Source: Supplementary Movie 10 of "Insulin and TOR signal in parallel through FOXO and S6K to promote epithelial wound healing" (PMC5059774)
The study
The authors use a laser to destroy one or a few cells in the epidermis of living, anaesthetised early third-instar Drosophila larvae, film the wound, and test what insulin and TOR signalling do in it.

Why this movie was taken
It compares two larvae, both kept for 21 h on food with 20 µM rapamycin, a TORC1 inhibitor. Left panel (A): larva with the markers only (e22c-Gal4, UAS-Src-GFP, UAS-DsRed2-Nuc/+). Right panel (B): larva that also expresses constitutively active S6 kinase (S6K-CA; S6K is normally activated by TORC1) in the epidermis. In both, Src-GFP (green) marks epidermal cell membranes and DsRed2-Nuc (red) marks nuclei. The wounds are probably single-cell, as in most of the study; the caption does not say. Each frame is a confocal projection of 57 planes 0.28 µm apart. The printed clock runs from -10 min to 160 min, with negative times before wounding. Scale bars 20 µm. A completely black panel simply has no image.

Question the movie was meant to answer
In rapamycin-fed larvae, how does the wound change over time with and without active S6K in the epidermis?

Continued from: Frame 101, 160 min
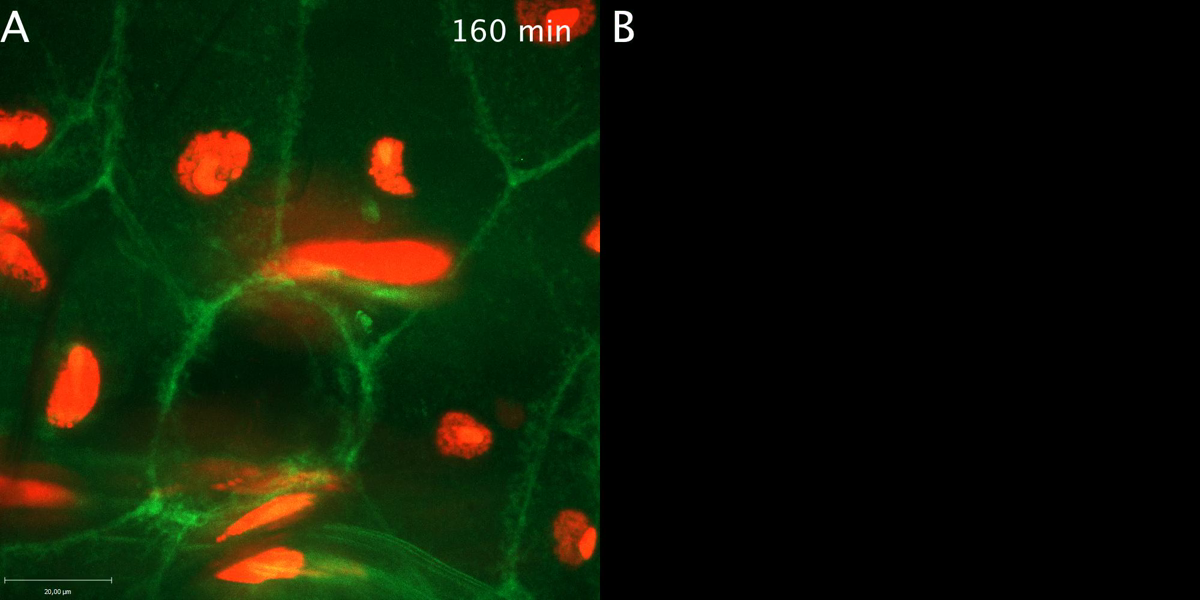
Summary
The larval epidermis repairs a lost cell without dividing: neighbours pull and spread over the gap. In other work this uses an actomyosin cable and lamellipodia, neither labelled here. Both epithelia were intact at –10 min, and by 10 min each had lost one cell, leaving wounds of similar area, about 2,500 µm². With S6K-CA, neighbours built up Src-GFP-rich, folded membrane along much of the wound edge by 20 min. They completed the ring by 40 min, contracted it to about 30 × 41 µm by 70 min, and left only a small pocket beside nuclear debris at 100 min. No clear gap remained at 120 min, although ordinary borders had not re-formed.

With rapamycin alone, the edge began to draw in between 20 and 40 min and kept a steady pull until about 80 min, rounding to about 46 × 51 µm by 70 min. It nearly stopped by 90–100 min and ended at about 40 × 44 µm at 160 min. A patchy fringe, present by 100 min, persisted without gaining ground. Active S6K goes with stronger contraction and, above all, a broad membrane advance that the control lacked.

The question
Partly answered. In these two rapamycin-fed larvae, the S6K-CA epidermis covered its wound by 120 min, whereas the rapamycin-only wound remained open at 160 min with a little over half its early area. The 20 min frame shows the earlier edge response, 100 min the near-closed versus largely open wounds, and 130 and 160 min the stall. The S6K-CA wound was not smaller at the start. This fits S6K acting downstream of TORC1 to promote closure, and agrees with a review of this study in which TOR/S6K acts in parallel with insulin/FOXO [PMC6352908]. In the study's own movie of an untreated single-cell wound, with the same markers, the gap also fills at roughly 110–130 min, so S6K-CA closure looks near normal. But that is a separate recording, and one larva per condition cannot establish how complete or reproducible the rescue is. The missing S6K-CA images after 120 min hide later remodelling.

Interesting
First, S6K-CA nuclei are larger and rounder, whereas control nuclei are smaller and often indented, most strikingly at 160 min. S6K may have promoted growth before wounding, so faster closure could partly reflect cell state. I am confident of the difference, not its cause. Inducing S6K-CA shortly before wounding, with DNA content and nuclear volume measured in matched segments, would test this.

Second, the control edge pulls in and protrudes, yet stalls. In the untreated movie the outline has shrunk to roughly 60% of its early area by 44 min, and a continuous frilly membrane band then fills the rest; the control reaches a similar fraction only by 80 min and never builds that band. It may therefore lack membrane supply more than force, or be held back by adhesion. The stall is fairly certain; the cause is a guess. Labelled myosin and actin, with laser cuts to the edge, would separate these.

Third, S6K-CA neighbours sealed last beside nuclear debris, as in the untreated wound, leaving a dense plug with radiating strands. Debris may slow membrane contact, and strands may be gathered folds; both are guesses. Repeated wounds with varied debris position, three-dimensional junction imaging and longer recording would test them.

